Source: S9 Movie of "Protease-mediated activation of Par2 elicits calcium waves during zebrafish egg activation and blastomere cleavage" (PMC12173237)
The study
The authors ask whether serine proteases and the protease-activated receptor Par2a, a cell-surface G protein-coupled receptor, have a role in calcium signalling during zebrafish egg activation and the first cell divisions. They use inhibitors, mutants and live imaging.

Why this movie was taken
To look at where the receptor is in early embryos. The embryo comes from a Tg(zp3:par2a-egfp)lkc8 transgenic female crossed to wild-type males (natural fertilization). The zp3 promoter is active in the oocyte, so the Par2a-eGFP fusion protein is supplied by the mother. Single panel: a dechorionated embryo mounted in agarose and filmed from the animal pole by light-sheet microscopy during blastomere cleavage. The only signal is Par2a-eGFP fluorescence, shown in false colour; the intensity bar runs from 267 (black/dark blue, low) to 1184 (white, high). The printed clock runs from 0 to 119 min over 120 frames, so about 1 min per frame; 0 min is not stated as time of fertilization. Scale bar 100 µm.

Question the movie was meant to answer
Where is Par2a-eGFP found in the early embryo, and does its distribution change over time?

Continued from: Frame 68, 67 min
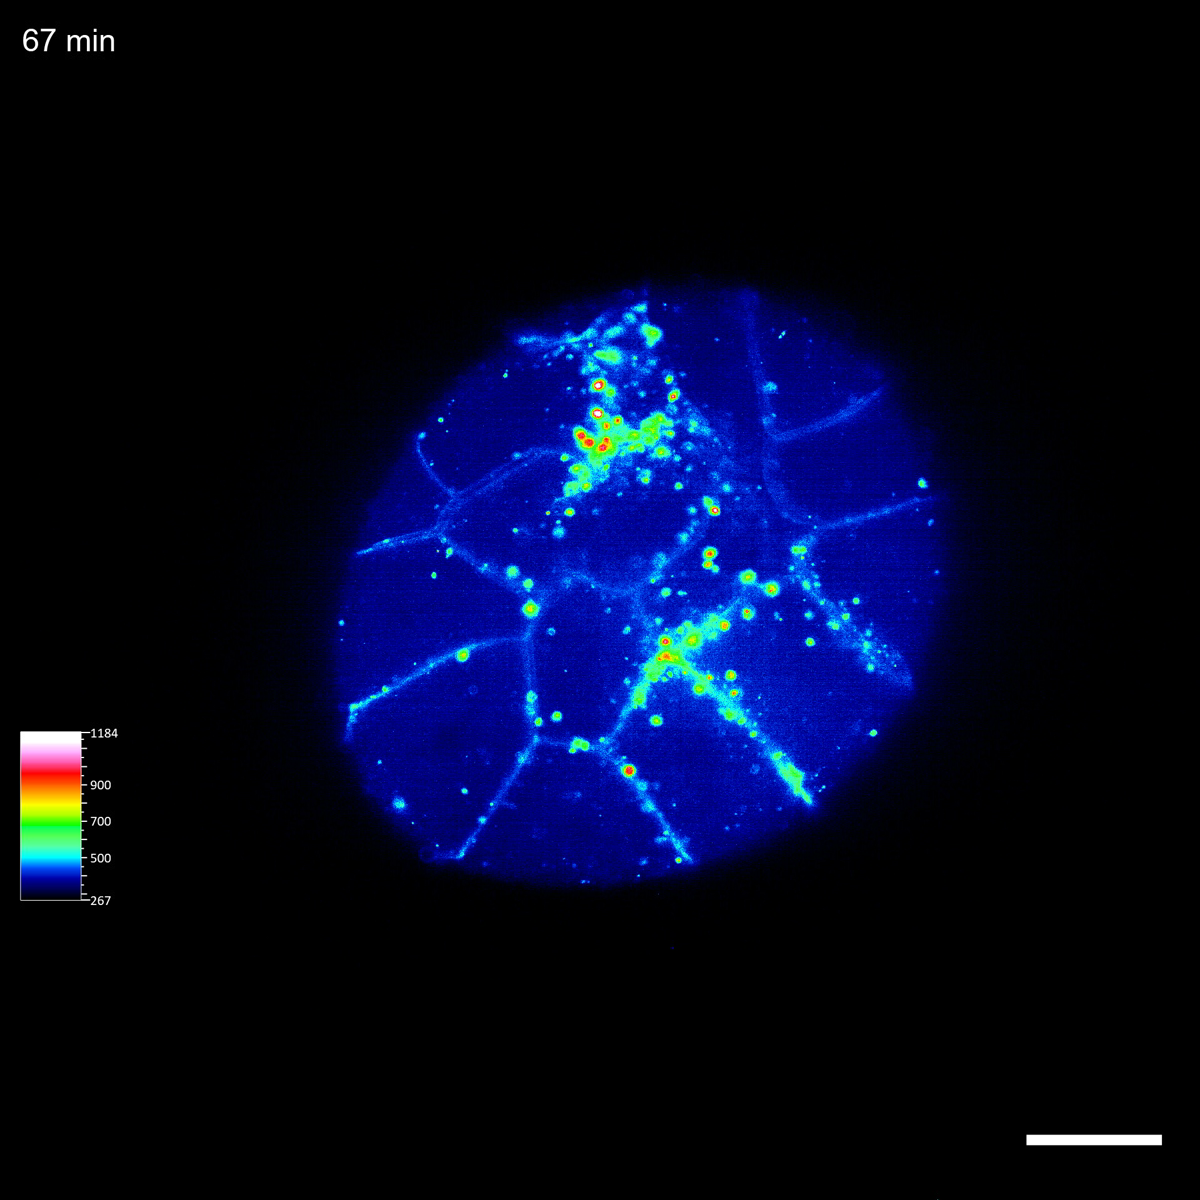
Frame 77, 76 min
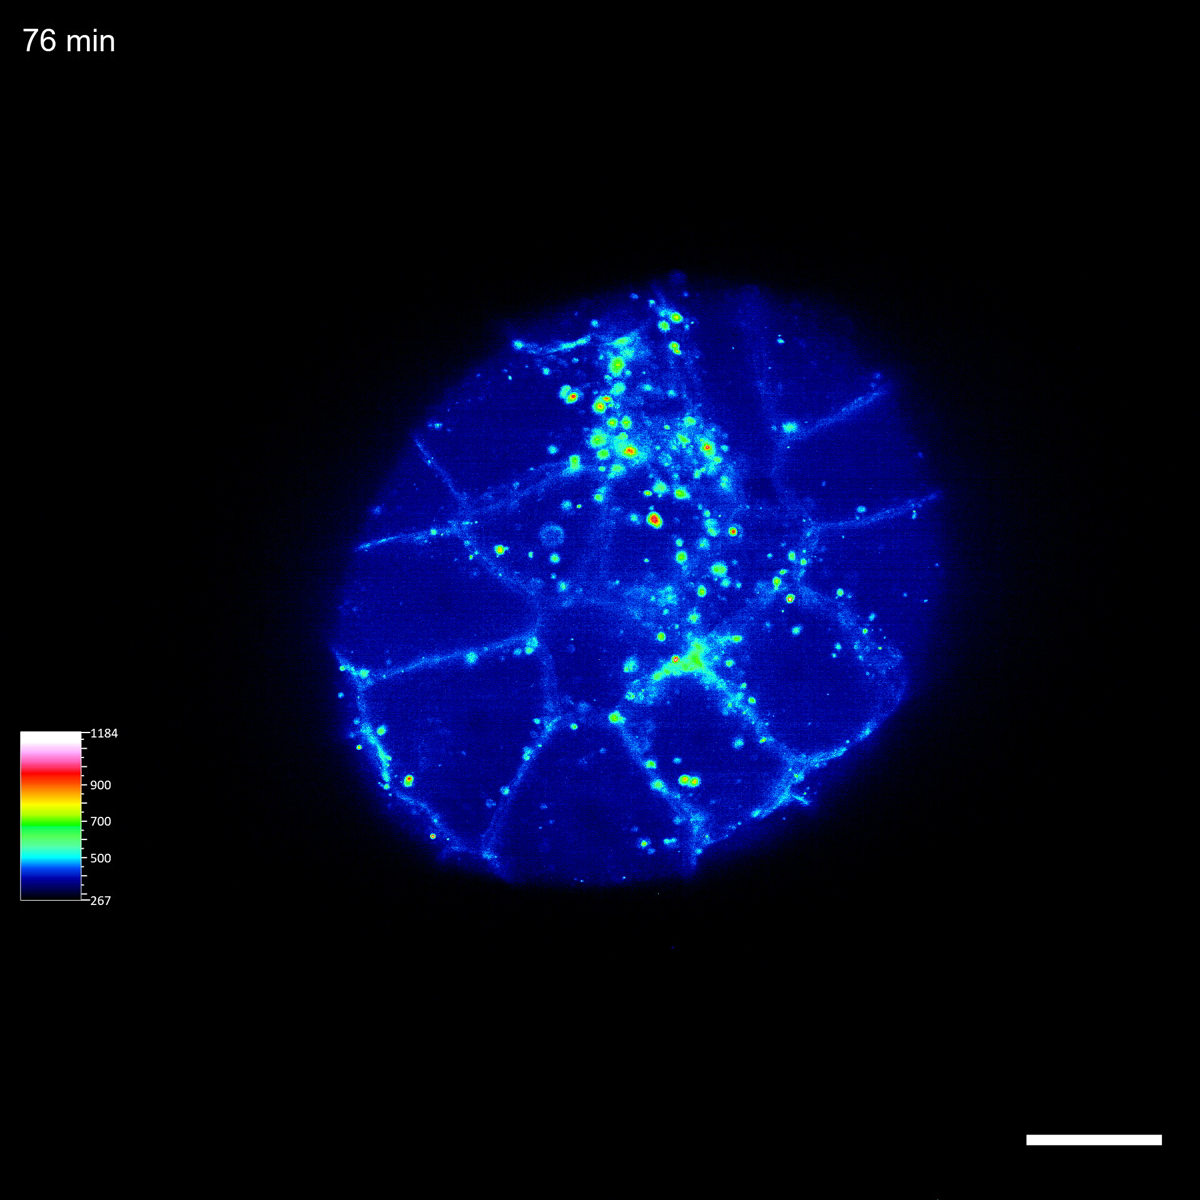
The fifth division, only inferred at 67 min, now produces visible boundaries, though a full 32-cell array is not resolved. A Par2a-eGFP band appears by 68–69 min across the inner cell beside one vesicle-rich cluster and reaches the central septum. It remains faint and broad, suggesting a young or tilted boundary, and has few bodies along it, so dense body alignment is again dispensable.

At several places on the margin, the outer ends of septa brighten and spread by 70 min, then send out lines parallel to the edge by 72 min. These probably separate outer daughters, seen only as slivers where the section cuts the curved blastodisc. Receptor on a tilted or folded outer surface could look similar.

The two large clusters loosen from about 70 min into separate bodies, while granular haze builds beside the central septum at 72–74 min. Bright-body signal across the section falls by more than 40% from 67 to 76 min, so many bodies probably leave the section with deep-cytoplasm flow, besides any spreading along microtubules. Neither vesicle fusion nor receptor internalization is visible.

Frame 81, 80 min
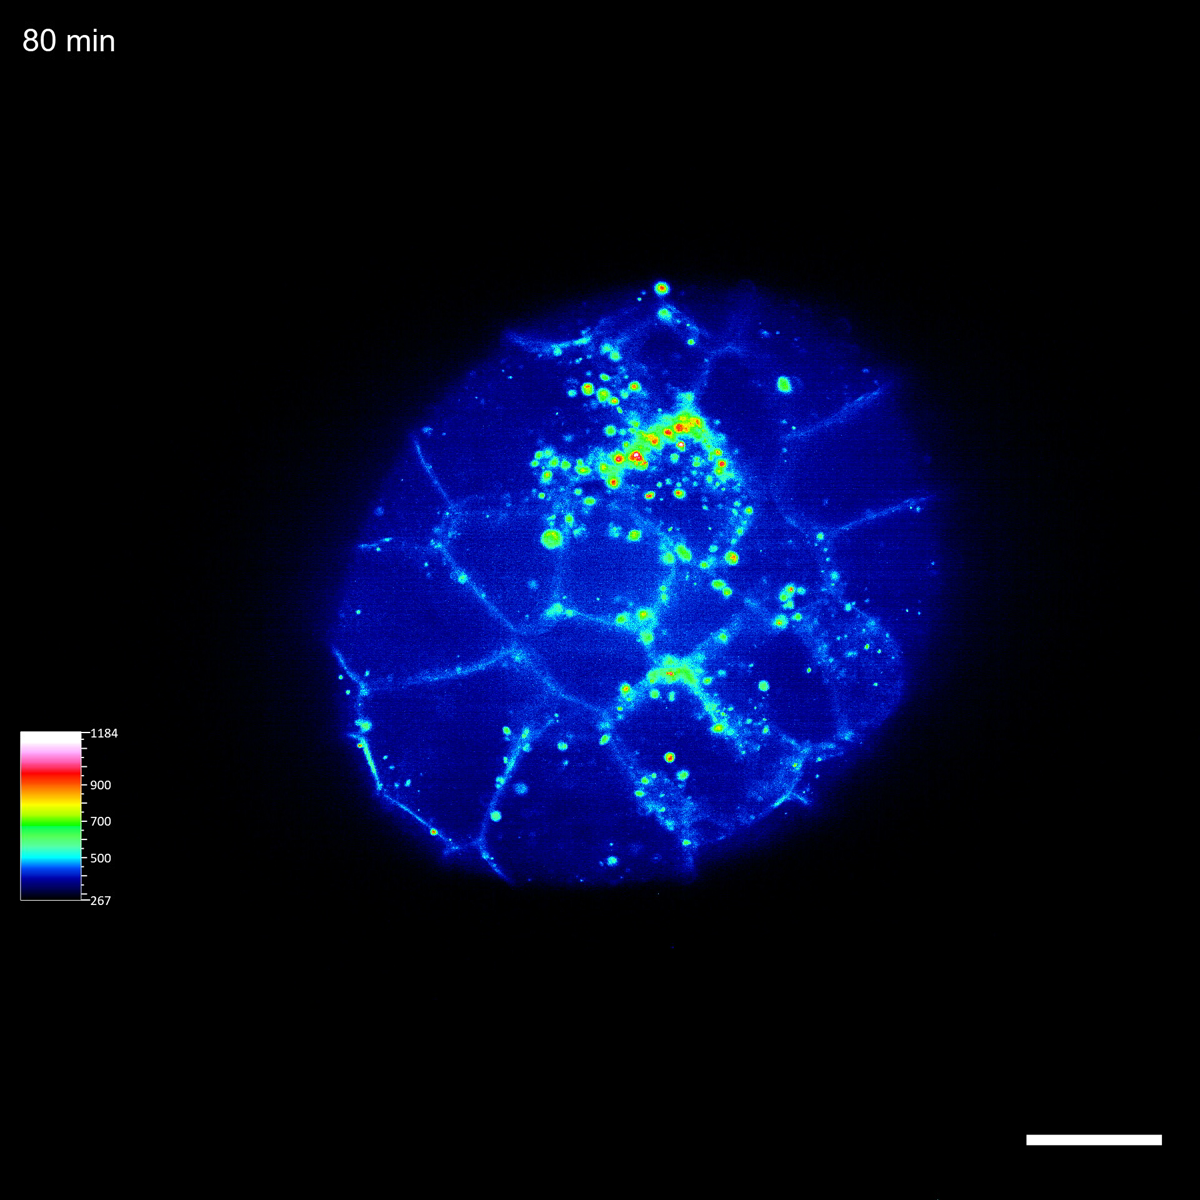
The inner blastomeres are sharpening their fifth-division boundaries and changing packing. By 79–80 min Par2a-eGFP outlines a polygonal central cell: the haze along the central septum resolves into a line, and a body-lined column beside it becomes a boundary. The contacts toward the opposite side straighten and turn diagonally at 79–80 min, probably as cortical tension and adhesion rebalance. Meanwhile, a septum near the margin blurs into granular haze, suggesting that it tilted or left the section.

The loosened vesicle-rich cluster forms an arc by 78 min, then a much denser band by 79 min that caps an inner cell and persists. This reversal shows that the loosening did not mean lasting loss of receptor. Bright-body signal in the whole section jumps by about two-thirds between 78 and 79 min, too fast for synthesis and more than sideways gathering can give, so bodies probably rose into the section; transport or cortical flow may then hold them near the cell boundary.

Cytoplasm in the central cells also brightens diffusely, perhaps from small vesicles or out-of-focus light. Lines parallel to the margin sharpen in places, but a continuous outer rim is still absent.

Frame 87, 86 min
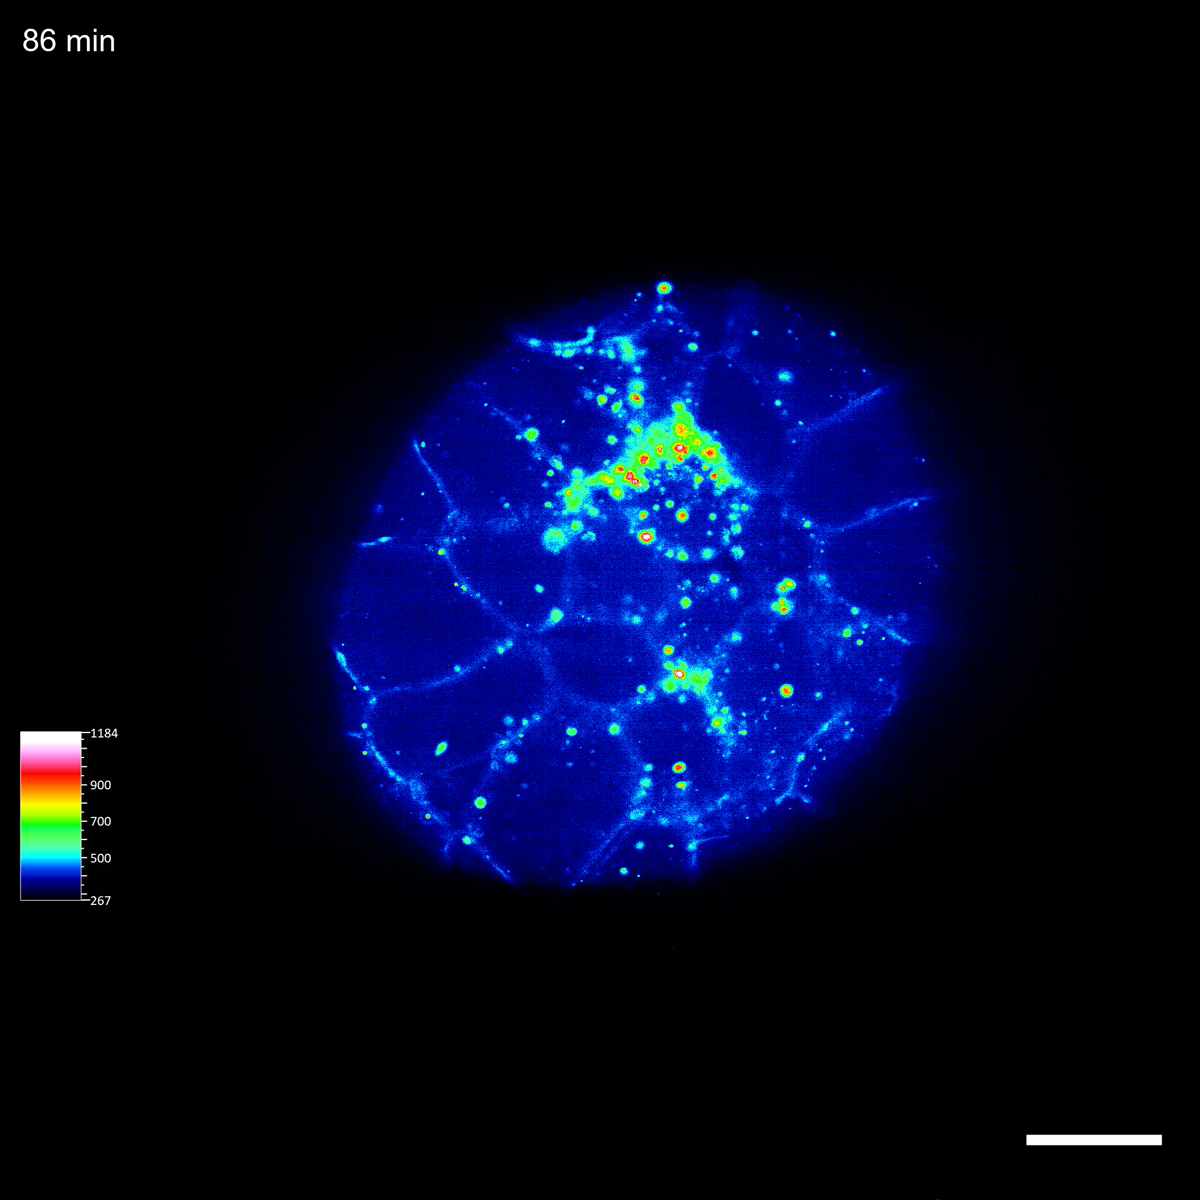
The embryo is between fifth-round cytokinesis and a probable sixth round, with contacts still being remodelled while vesicle-like bodies stay concentrated. The septum that had blurred near the margin resolves over 83–86 min into a bent Par2a-eGFP boundary with a branch reaching the edge. A granular patch in a margin cell on another side also gives way to a line. A neighbouring septum loses its continuous line from about 83 min, leaving mainly bodies, so tilting or sixth-round furrow tension may be moving contacts through the section.

The vesicle-rich band thickens steadily from an arc into a compact wedge above the inner cell, while the boundaries of the polygonal central cell dim and lose bodies. The smaller cluster also tightens. Sustained gathering fits microtubule transport or cortical flow, but one corner body saturates at 82–83 min, then fades and broadens by 86 min, so depth changes matter too. The central cytoplasmic brightening reverses, favouring out-of-focus light over lasting receptor accumulation. No vesicle fusion or continuous outer rim is visible.

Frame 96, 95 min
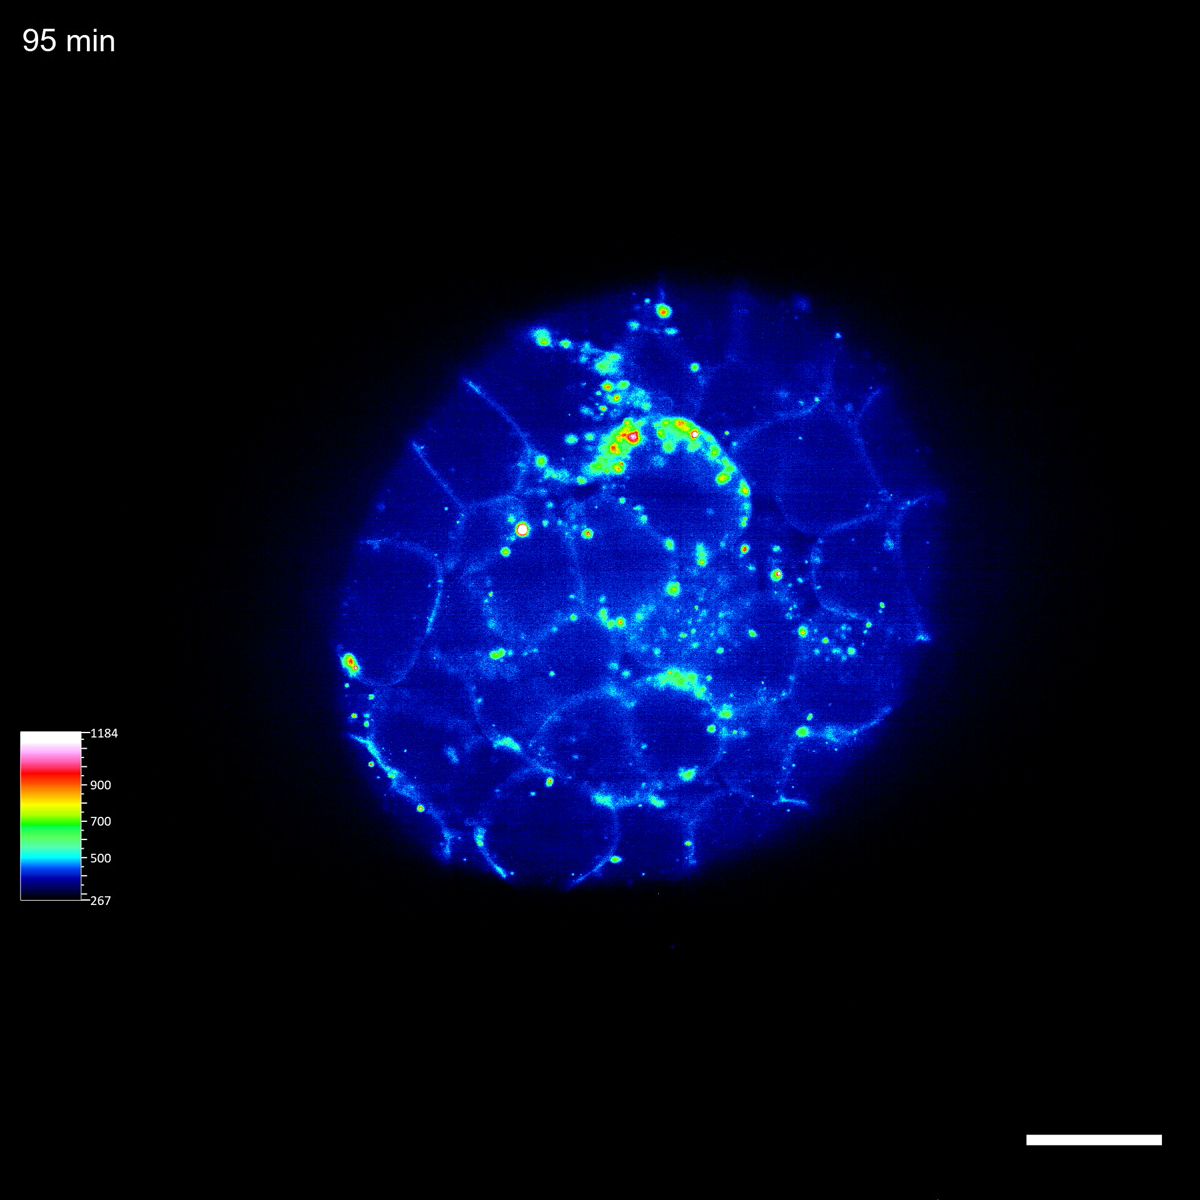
The inner blastomeres rapidly reshape, probably during or just after the sixth division. Packing changes little until 91 min, one rounded outline appears at 92 min, and by 94–95 min angular contacts give way to curved Par2a-eGFP outlines around separate, rounded cells, including a pair sharing a faint septum. Cortical tension rising over adhesion would round cells this quickly. In zebrafish the sixth cleavage is largely horizontal, stacking daughters in two tiers, so some outlines may belong to cells newly in the section. A depth shift alone looks different: for one minute at 88 min the blastodisc is about 15 µm wider and other contacts appear, then everything reverts, whereas its width is steady at 92–95 min.

The vesicle-rich wedge thins into an arc hugging one rounded cell, while bodies scattered over that cell clear. The wedge I described at 86 min may therefore have been partly this cortical layer cut obliquely, which weakens the case for transport alone. Bodies lie close to the membrane, but fusion is not visible.

Fine granules and haze rise between the central cells from 94 min, perhaps small vesicles or deeper cytoplasm. Receptor now outlines much of several cells, yet the embryo's outer margin still lacks a continuous rim.

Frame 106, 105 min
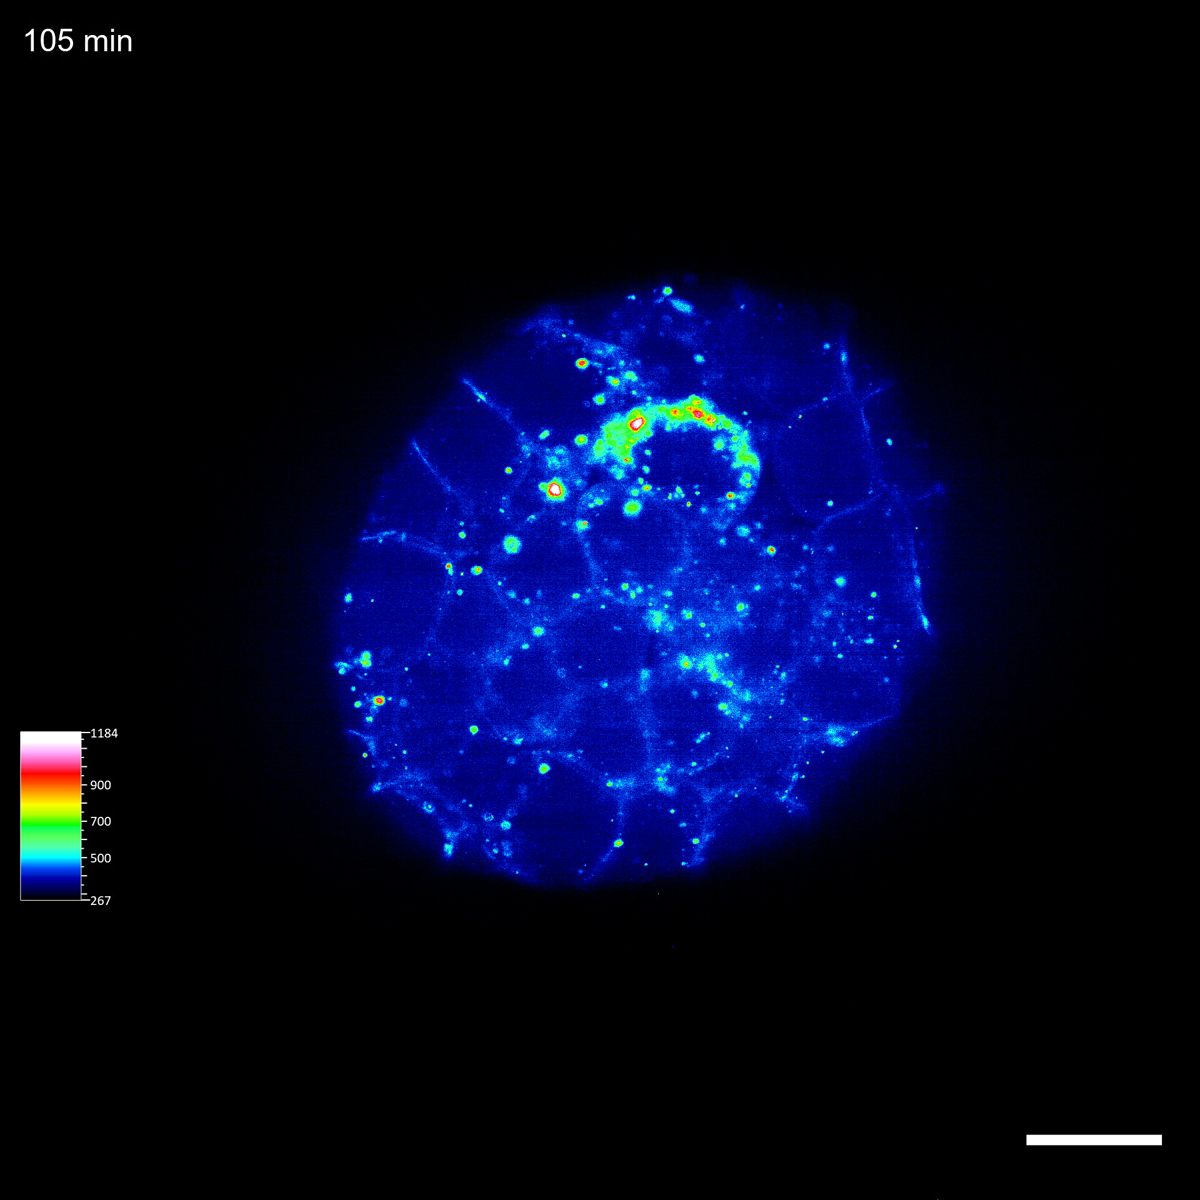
The inner blastomeres settle back into contact after rounding up, and one new boundary matures. The faint septum between the paired rounded cells is still weak at 97–98 min, becomes a clear Par2a-eGFP line by 102–103 min and persists at 105 min. A vertical plane thus did form there, so horizontal sixth cleavage cannot explain every new outline. Curved contacts flatten into more angular ones, and oval outlines near the margin fade, probably as cortical tension relaxes and adhesion recovers.

The vesicle-rich arc persists throughout, then between 103 and 105 min curls further round its cell and encloses a smaller clear interior. The cell may be rounding for a seventh division, or its narrower top may be entering the section. The smaller cluster grows a diagonal tail by 102–103 min, then loosens by 105 min.

A line parallel to one margin sharpens, probably bounding outer daughters. Bodies remain beside membranes without visible fusion, and a continuous outer rim is still missing.

